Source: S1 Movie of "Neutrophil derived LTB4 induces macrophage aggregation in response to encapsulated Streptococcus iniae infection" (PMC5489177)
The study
The authors inject the fish pathogen S. iniae into the otic vesicle of zebrafish larvae 2–3 days post-fertilization and image fluorescent macrophages, asking how host and bacterial signals shape their behaviour. They define a macrophage aggregate as 4 or more macrophages grouped by 24 h post infection in the trunk near the caudal hematopoietic tissue.

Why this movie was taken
It is part of the basic description of these aggregates. It is a live time lapse of one aggregate in a Tg(mpeg1:dendra2) x Tg(mpeg1:mCherry-histone2b) larva: macrophage cytosol is green, macrophage nuclei are magenta. Dose and age for this movie are not stated. The large lower-left panel is the main view; the top and right panels appear to be side views of the same volume (not stated). White arrows mark macrophages outside the aggregate; the red arrow marks one macrophage to follow. The printed clock runs from 0000 to 59:37, most likely minutes:seconds, so about 30 s per frame. Scale bar 20 µm.

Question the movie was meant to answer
How do macrophages within the aggregate and those near it behave over time?

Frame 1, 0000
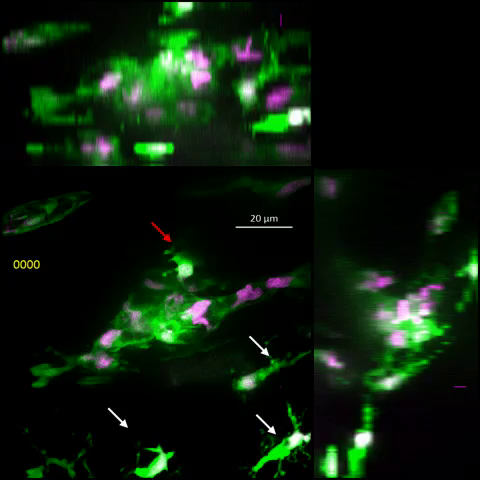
Macrophages in this larva have already gathered into an aggregate in the trunk, far from the ear, where the bacteria were injected. Macrophages are motile phagocytes that extend protrusions to sample tissue, crawl toward microbial or host damage signals, and engulf what they find. The caudal hematopoietic tissue nearby is a blood-forming niche with a venous plexus and many macrophages, so cells could be recruited locally or from blood. In mycobacterial infections, similar clusters become granulomas that exchange cells with their surroundings. Whether this one is equally dynamic is what the movie can test. Bacteria are unlabelled, so what holds the cluster together cannot be seen.

At the start, roughly eight or more H2B-marked nuclei crowd into an elongated group, well above the four-cell definition. The side views place nuclei at several depths, so cells are probably stacked in three dimensions. Their Dendra2-filled cytoplasm abuts too closely to trace individual borders; contact seems likely, but fusion cannot be judged. Macrophages outside stand apart, with long or branched protrusions suggesting active probing. The tracked macrophage sits at the aggregate's margin, with a compact body and short protrusions pointing outward. One frame cannot tell whether it is joining, leaving or staying.

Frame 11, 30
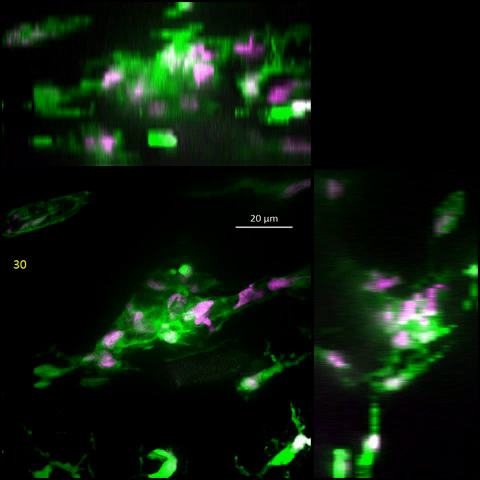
Over about 30 s, the macrophages outside the aggregate reshape while its core holds together. The H2B-marked nuclei within the cluster keep nearly the same arrangement, apart from a small shift shared by the whole field, so the cells have not visibly exchanged places.

One neighbouring macrophage curls from a spiky body into a thick crescent. Its cytoplasm could be wrapping around an unseen target, but a broad protrusion turning during exploration would look similar. Another loses many fine side branches and keeps a long, curved process, while a third now shows more branches at its leading tip. Such quick remodelling probably reflects local actin assembly in some protrusions and disassembly in others, letting cells survey tissue without travelling far.

The tracked macrophage now appears as a rounded body beside a small separate spot, without its outward protrusions. It may be retracting them, but it lies near the limit of the imaged depth, and the shared shift could have cut off part of it. Neither departure nor fragmentation is established.

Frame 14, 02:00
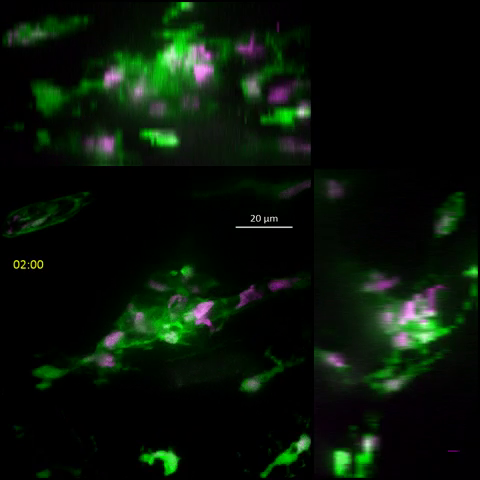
Over these 90 s the macrophages near the aggregate keep rebuilding their edges, while those inside it stay put: the H2B-marked nuclei of the core hold the same arrangement. The crescent-shaped neighbour first opens and puts out short projections on the side away from its hollow, then pulls these back and extends an arm the opposite way, leaving an arch. Its arms never close into a cup, so the frames favour exploratory probing over the engulfment suggested earlier, though an unlabelled target cannot be excluded. Such switching probably reflects competing sites of actin assembly, with none yet stable enough to commit the cell to a direction.

The branched neighbour nearby loses its fine processes and becomes slimmer, elongated as if polarizing, but it barely travels. Some thin branches may be lost to slight dimming of the field. The tracked macrophage remains at the aggregate's margin, less round and with a ragged outline, so it has not left.

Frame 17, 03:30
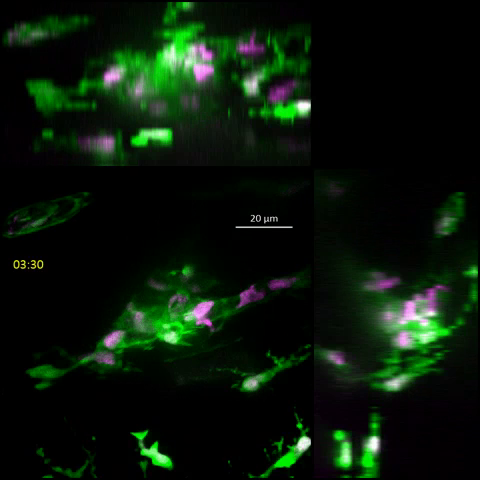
The macrophages outside the aggregate keep exploring without settling on a direction, while the core still does not rearrange. The former arch-shaped neighbour first raises two prongs, then straightens into an elongated body with a thin neck ending in a splayed tip. Its hollow opens rather than closes, further weakening the engulfment reading. The tip probably spreads by branched actin assembly at a new leading edge, but the cell body has barely advanced.

The two neighbours nearby regain fine side branches, so the slimming noted earlier was temporary and not lasting polarization. Some branches may have come into view through a small depth shift, since other cells fade in the same interval.

At one end of the aggregate, a marginal nucleus becomes flatter and longer, and cytoplasm beyond it reaches slightly outward. This could be a cell stretching or its nucleus tilting; neither shows departure. The tracked macrophage remains a compact body at the margin.

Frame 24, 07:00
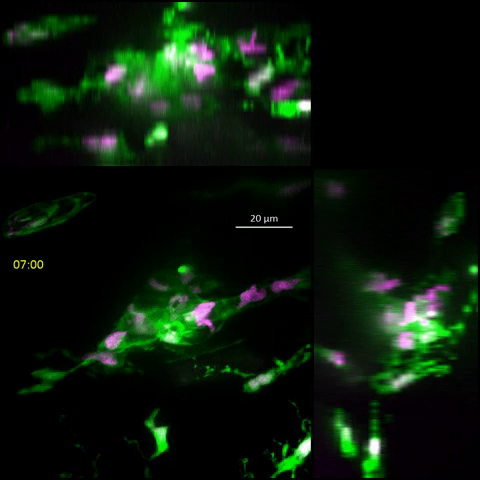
A macrophage outside the aggregate has begun to polarize, while the core still holds its arrangement. The former arch-shaped neighbour passes through a branched, several-armed form, then resolves into a slim body with one long arm reaching toward the aggregate. Its rear draws in and its body shifts about 5 µm that way, probably as one actin-rich front outcompetes the others and myosin contracts the back. Attraction to the aggregate is possible, but one short advance does not establish it.

The branched neighbour's nucleus stretches and shifts several micrometres along the cell axis, away from a lengthening, beaded process. The nucleus may be squeezing forward through tight tissue, with that process a trailing tether or a probe.

At one end of the aggregate, peripheral cytoplasm forks and extends an arm outward while a thin strand still links it to the cluster, so attached cells also probe. The tracked macrophage stays compact at the margin, its accompanying spot no longer visible.

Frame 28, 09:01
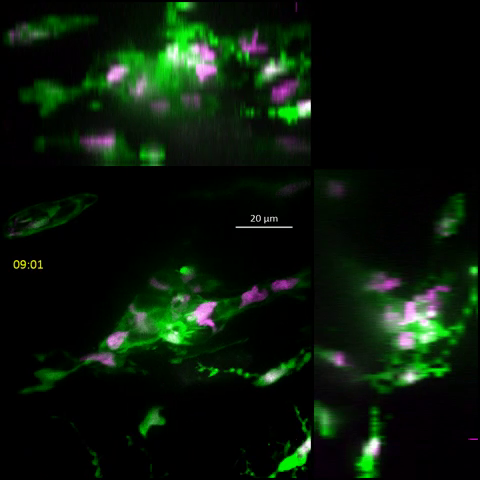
The macrophage that seemed to be advancing on the aggregate is now also travelling in depth, so its migration is three-dimensional. It curls its long arm into a crescent, almost disappears at 08:31, then returns as a dimmer, compact body. The side views show it descending to the edge of the imaged volume while aggregate nuclei keep their depths, so the cell itself moved. With part of it probably outside the volume, its compact outline does not prove retraction, and attraction to the aggregate gains little support.

The branched neighbour moves its nucleus about 4–5 µm farther from its beaded process, whose far end stays nearly fixed while the connecting stretch lengthens. This favours the tether reading, perhaps through adhesion at that end, yet the tip sprouts fresh branches and so still probes.

The aggregate's core again keeps its arrangement, and the tracked macrophage stays compact at the margin. Attachment to neighbours or matrix could restrain these cells, but the markers do not show adhesion.

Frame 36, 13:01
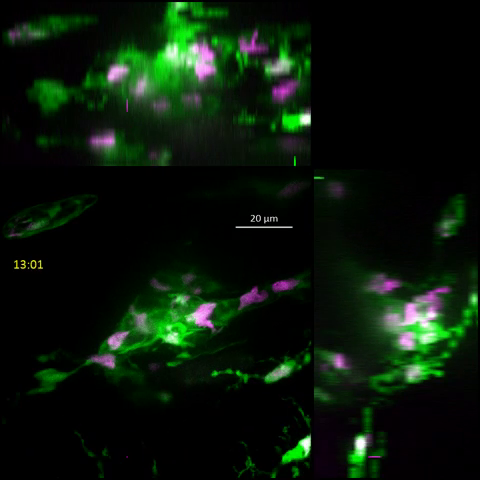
The tracked macrophage most likely leaves the margin by crawling across the shallow face of the aggregate rather than into it. Between 09:31 and 11:31 its Dendra2 body fades at the shallow depth limit, while in that same shallow plane a second Dendra2 spot brightens about 10 µm farther over the cluster. Both are visible around 10:01, as expected if one cell is shifting its mass forward with part of it outside the imaged volume. By 13:01 the H2B signal at the new site has strengthened too, so a nucleus is coming into view above the core. A hand-over between two cells at the limit cannot be fully excluded. The side views place this signal well above the core nuclei, which stay in place.

The roaming neighbour's visible cytoplasm shifts about 8 µm toward the aggregate, dimming at the deep limit. From 12:31 a separate H2B nucleus rises from that limit about 11 µm nearer the cluster, while nuclear signal persists in the roaming cell. The newcomer has much less Dendra2 for its H2B, which favours a second macrophage emerging from below, although one stretched nucleus dipping out of the volume could look similar. The approach modestly strengthens attraction, but contact is not shown.

The branched neighbour's beaded process shortens by about 5 µm as its nucleus creeps onward, as expected if the anchored end is releasing and actomyosin is pulling in the rear. The aggregate's outward arm also withdraws about 3 µm, a probe rather than a departure.

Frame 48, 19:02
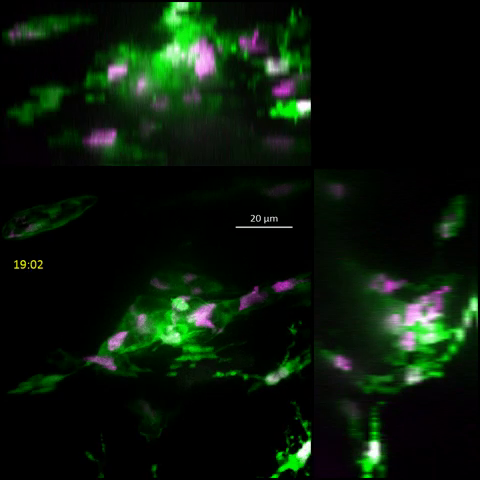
A macrophage nucleus is squeezing across the shallow face of the aggregate, and it most likely belongs to the tracked cell. The rounded Dendra2-bright body that now seems to lie inside the cluster is above it in the side views and carries its own H2B signal. From about 17:00 that nucleus pushes a lobe forward along a smooth curve, so that by 19:02 it spans roughly 16 µm while its rear has barely moved. Such stretching probably reflects a front that advances before the nucleus is pulled through a thin gap under overlying tissue. The Dendra2 bars multiplying along the shallow flank are sections of the thin, sloping sheet this cell spreads ahead of itself, cut at successive depths.

Beneath them the aggregate's nuclear arrangement persists. At one end the outward arm slims and re-extends about 7 µm, confirming repeated probing.

The first roaming macrophage fades at the deep limit by about 13:31 and is not clearly seen again. The nucleus that emerged nearby, now with dim cytoplasm around it, skirts the edge of the cluster, then retreats roughly 15 µm and rises in depth. If this is a second macrophage, it passes beneath the aggregate and moves off without joining, so attraction gains no support.

The branched neighbour's nucleus nearly stops while new branches sprout from its body, and the beaded process's far end still holds. The release suggested earlier was therefore incomplete, and the cell has returned to probing.

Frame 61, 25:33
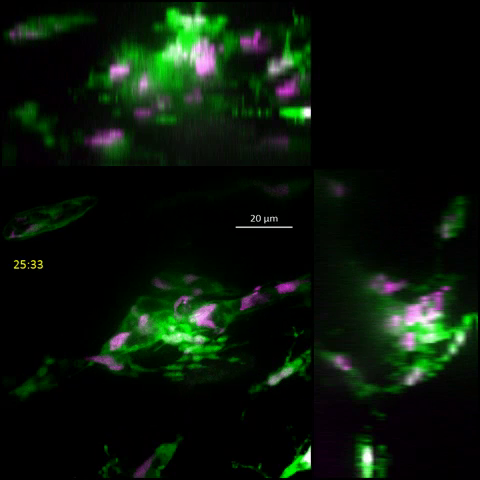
The macrophage on the aggregate's shallow face moves on, uncovering the core beneath. The rear of its stretched H2B nucleus catches up with the front, so that by 25:33 the whole nucleus has advanced about 9 µm and turned sideways, still above the core in the side views. Its Dendra2 sheet shifts with it. As it passes, the bright body clears from beside the stable forked nucleus between 22:32 and 24:32, re-exposing a curved nucleus around a dark hollow. This was uncovering, not remodelling: that curved nucleus and hollow were already visible in the first minutes. A vacuole or phagosome may be indenting it. The core nuclei hold position.

At the aggregate's end, the thin strand tying the outward Dendra2 body to the cluster parts at about 21:30. The body becomes branched, shifts several micrometres outward and sinks, while the strand's stub stays with the cluster. The body shows no H2B signal of its own, so it may be a long extension of the marginal cell or a macrophage whose nucleus is out of view. A dim, deeper process may still link them.

The branched neighbour reels in its beaded process. The tip recedes about 13 µm from 19:02 to about 23:30, steadily at near 3 µm/min, while the nucleus barely moves. That pace suits active actomyosin retraction after adhesion is lost better than elastic recoil.

The macrophage that emerged from below elongates and carries its nucleus about 20 µm farther from the aggregate, also moving shallower, as in patrolling.

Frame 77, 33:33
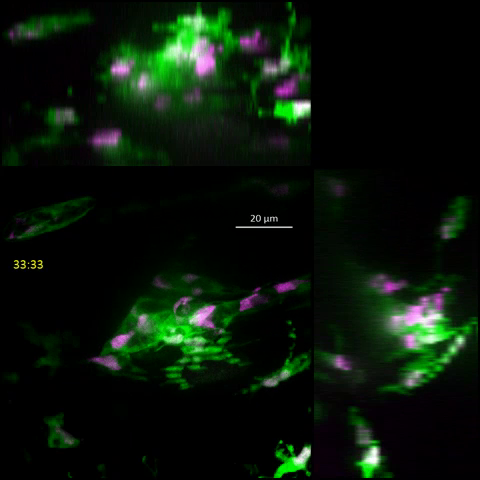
The macrophage that emerged from beneath the aggregate now commits to directed migration past it. After nearly leaving view at the imaged edge, what appears to be the same cell re-emerges and crawls sideways, carrying its nucleus about 30 µm in 8 min (nearly 4 µm/min) at almost constant depth. The nucleus stretches and curves during travel, then compacts as the cell shortens. It probably deforms in tight tissue under actomyosin force, and the path again favours patrolling over recruitment.

The macrophage on the aggregate's shallow face, most likely the tracked cell, pauses instead. Its H2B nucleus stays over the flank and shifts by only a few micrometres, while a thin nuclear tongue and Dendra2 projections reach farther along the flank. It is probably probing or gripping before its next advance.

At the aggregate's end, the detached Dendra2 body fades from its former site while cytoplasm appears deeper in the side view, so it has probably swung downward; a separate cell could contribute. The nearby nucleus stays put.

The core also holds, and its curved nucleus keeps wrapping the dark hollow, which favours a persistent vacuole or other indentation; its contents remain unknown. The branched neighbour's nucleus now looks clearly two-lobed while a beaded process extends toward the aggregate's side, suggesting constriction during renewed probing.

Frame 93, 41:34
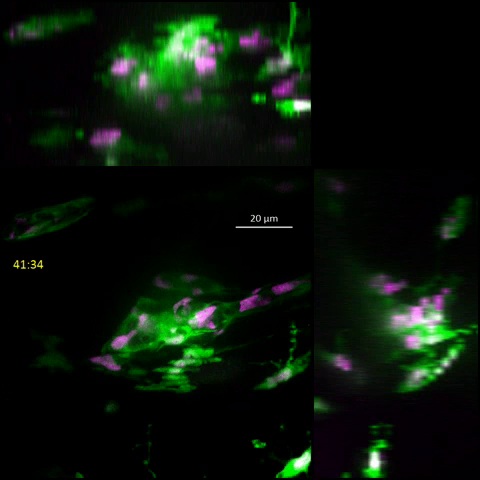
The macrophage on the aggregate's shallow face starts moving again, heading off the cluster. Its H2B nucleus first sends a narrow tongue about 8–10 µm ahead along the flank, then the main lobe follows by roughly 6 µm, most of it near 41:00. Its Dendra2 projections withdraw behind it and spread about 8 µm in front. Front-first extension, with the nucleus pulled after it, is the same stepwise advance that carried this cell, most likely the tracked macrophage, across the aggregate. The core beneath holds, including the nucleus curled around its hollow. As the flank clears, a faint, straight strand beside the aggregate is more fully exposed; it has been there from the start, so it is not a new process of this cell.

The macrophage that emerged from beneath leaves the imaged area without joining the aggregate. Its nucleus reaches the edge by about 36:00, covering roughly 20 µm in 2.5 min, about twice its earlier speed, and little is left in view by 37:30. A dim Dendra2 body shows at the deep limit beneath the aggregate's end, either the detached body seen earlier or another macrophage passing below.

The branched neighbour extends, then retracts its trailing end while new branches sprout from the aggregate-facing side. Its nucleus loses its two-lobed shape, so the constriction was temporary, and shifts only about 3 µm: it is switching fronts more than travelling.

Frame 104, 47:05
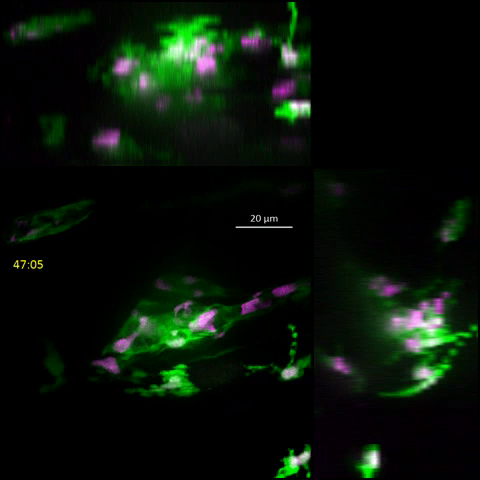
The macrophage from the shallow face carries its nucleus clear of the aggregate, while the core keeps its nuclear arrangement, including the nucleus curled around its hollow. The same H2B nucleus, followed from above the cluster, moves about 4 µm in the first minute and about 7 µm in all. It sinks along the curved surface and gathers from a stretched into a compact form. Between 41:34 and about 44:35 the cluster-side projections withdraw and the Dendra2-filled cytoplasm draws together, opening a gap of several micrometres. Actomyosin contraction with loss of adhesion on that side would explain the withdrawal, though hidden contacts may persist. If this is the tracked macrophage, as is most likely, it has crossed the aggregate from one margin to the other without joining the core.

The branched neighbour completes its switch of fronts: its old end retracts, its nucleus rounds up, and by 45:05 a new process about 12 µm long reaches toward the aggregate. The process then gets no closer and the body barely advances, which favours probing over recruitment.

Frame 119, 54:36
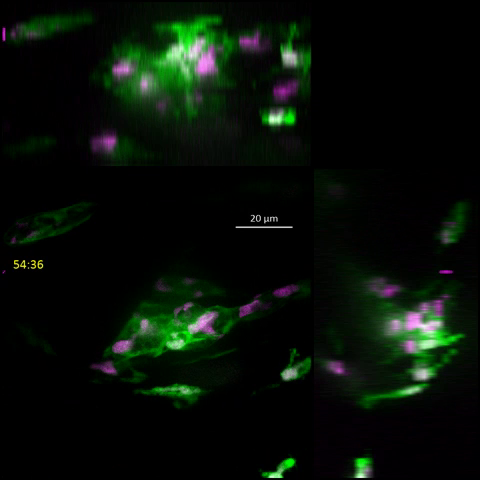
The macrophage that crossed the aggregate now behaves as an independent cell, flattening into a slim spindle beside it and extending deeper. Its cluster-side projections vanish, the gap widens, and the side views show its process lengthening by roughly 8 µm along a curved path. The process continues the same smooth curve the cell followed over the aggregate, so it probably tracks a tissue surface through new adhesion and actin assembly, although no matrix is labelled.

The branched neighbour withdraws first its aggregate-facing process and then its older beaded one, while its nucleus stays put. The switch of fronts I called complete was only another probe.

Another of the arrowed outside macrophages, which had probed with branching arms while its nucleus barely moved for some 50 minutes, now sets off away from the aggregate. Its front extends first, then its H2B-marked nucleus shifts about 7 µm between 52:06 and 53:36, leaving cytoplasm behind it. This suggests stepwise movement, with actomyosin probably moving the nucleus after the front anchors, and shows that a long-stationary prober can quickly become a migrator.

The core still keeps its arrangement, but the curved nucleus partly opens and its hollow becomes less distinct. Either the indentation is relaxing or the nucleus is tilting.

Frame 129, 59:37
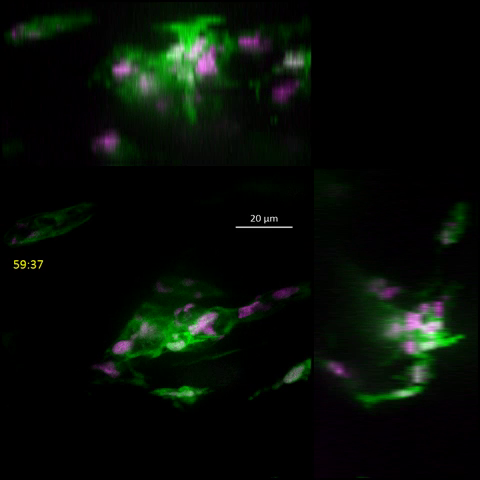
The macrophages around the aggregate keep travelling and probing as the movie ends, while the core remains a stable group. The outside macrophage that had just set off slides out of the imaged area, its nucleus first and its aggregate-facing end last, with little change in depth. This completes the stepwise movement seen earlier, probably by actomyosin pulling in the rear, and takes it away without joining.

The branched neighbour loses its upright branches by about 55:36, then stretches its nucleus and sends a thin, beaded process of roughly 12 µm back along its former axis. This is another change of front with little travel.

The detached flank macrophage draws in one end by about 6 µm but keeps its deep, curved process, suggesting stronger adhesion there. It has not rejoined the cluster.

Core nuclei, including the curved one, hold position. Over the hour, a stable interior coexists with a macrophage that crosses the shallow face and leaves on the far side. That cell is most likely the tracked one, which would put it some 40 µm from where it started.

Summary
Macrophages in this larva form a persistent aggregate whose core nuclei keep their arrangement for the hour, perhaps through adhesion or confinement, though neither is labelled. Its surroundings are mobile. The tracked macrophage leaves the margin between 09:31 and 11:31 and most likely crawls over the shallow face. Its H2B nucleus comes into view above the core by 13:01, stretches to about 16 µm by 19:02, pauses over the flank (25:33–33:33) and comes off the far side by 44:35, ending as a slim spindle. The path spans some 40 µm. The nucleus can be followed from about 13:00 onward; only the hand-over near 10:00, at the depth limit, is inferred.

At one end, a Dendra2-bright arm extends and withdraws, then its strand parts at about 21:30 and the body sinks away.

Outside, one macrophage approaches and disappears at the deep limit by 13:31. A nucleus, probably of a second cell, emerges beside it, retreats, migrates past and leaves by about 37:30. The branched neighbour repeatedly changes fronts, travelling only some 12 µm. Another arrowed cell probes in place for about 50 minutes, then leaves. In other zebrafish work, single macrophages also pass through several shapes as they migrate [PMC8115330].

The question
The movie largely answers the question. Macrophages in the core stay in place (compare 0000, 19:02, 41:34 and 59:37). One at the surface, most likely the tracked cell, crosses the aggregate and leaves on the other side (10:01–54:36) without entering the core. Nearby macrophages remain motile but differ: some probe on the spot, some pass by, and one switches from probing to migrating. None is clearly seen to join.

The aggregate is therefore mobile at its boundary, as in mycobacterial granulomas, where cells enter and leave [PMC4779130]. One aggregate over an hour, with unlabelled bacteria and no uninfected comparison, cannot show exchange rates, long-term stability or attraction. The crossing cell keeps a visible gap from part of the core, so whether it ever adhered to it is unknown.

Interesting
1. The crossing cell moves like an inchworm: its nucleus sends a lobe forward, stays stretched for minutes, and then the rear follows (17:02–25:33, and again near 41:00). Its whole path, and its final process, follow one smooth curve in depth, so a tissue surface probably guides it through a tight space (moderate confidence). Labelled matrix, an epidermal marker and a *kdrl* vessel reporter would show which surface, and whether the aggregate sits inside or outside vessels.

2. A core nucleus curves around a hollow at 0000 and 03:30, is hidden at 19:02 as the crossing cell passes above, and is exposed again by 24:32. The hollow therefore predates that passage. It may be a large vacuole or phagosome. I am confident of the shape, much less of its cause. Labelled *S. iniae* with a lysosomal dye or membrane marker would test this.

3. The branched neighbour's beaded process kept its far end nearly fixed while its nucleus moved away (07:00–09:01), then shortened steadily at near 3 µm/min and was gone by about 23:30. Adhesion at the tip may restrain travel, and the slow pace suggests active retraction rather than recoil (moderate confidence). Imaging a tagged adhesion protein and laser-cutting the process would show whether it bears tension.

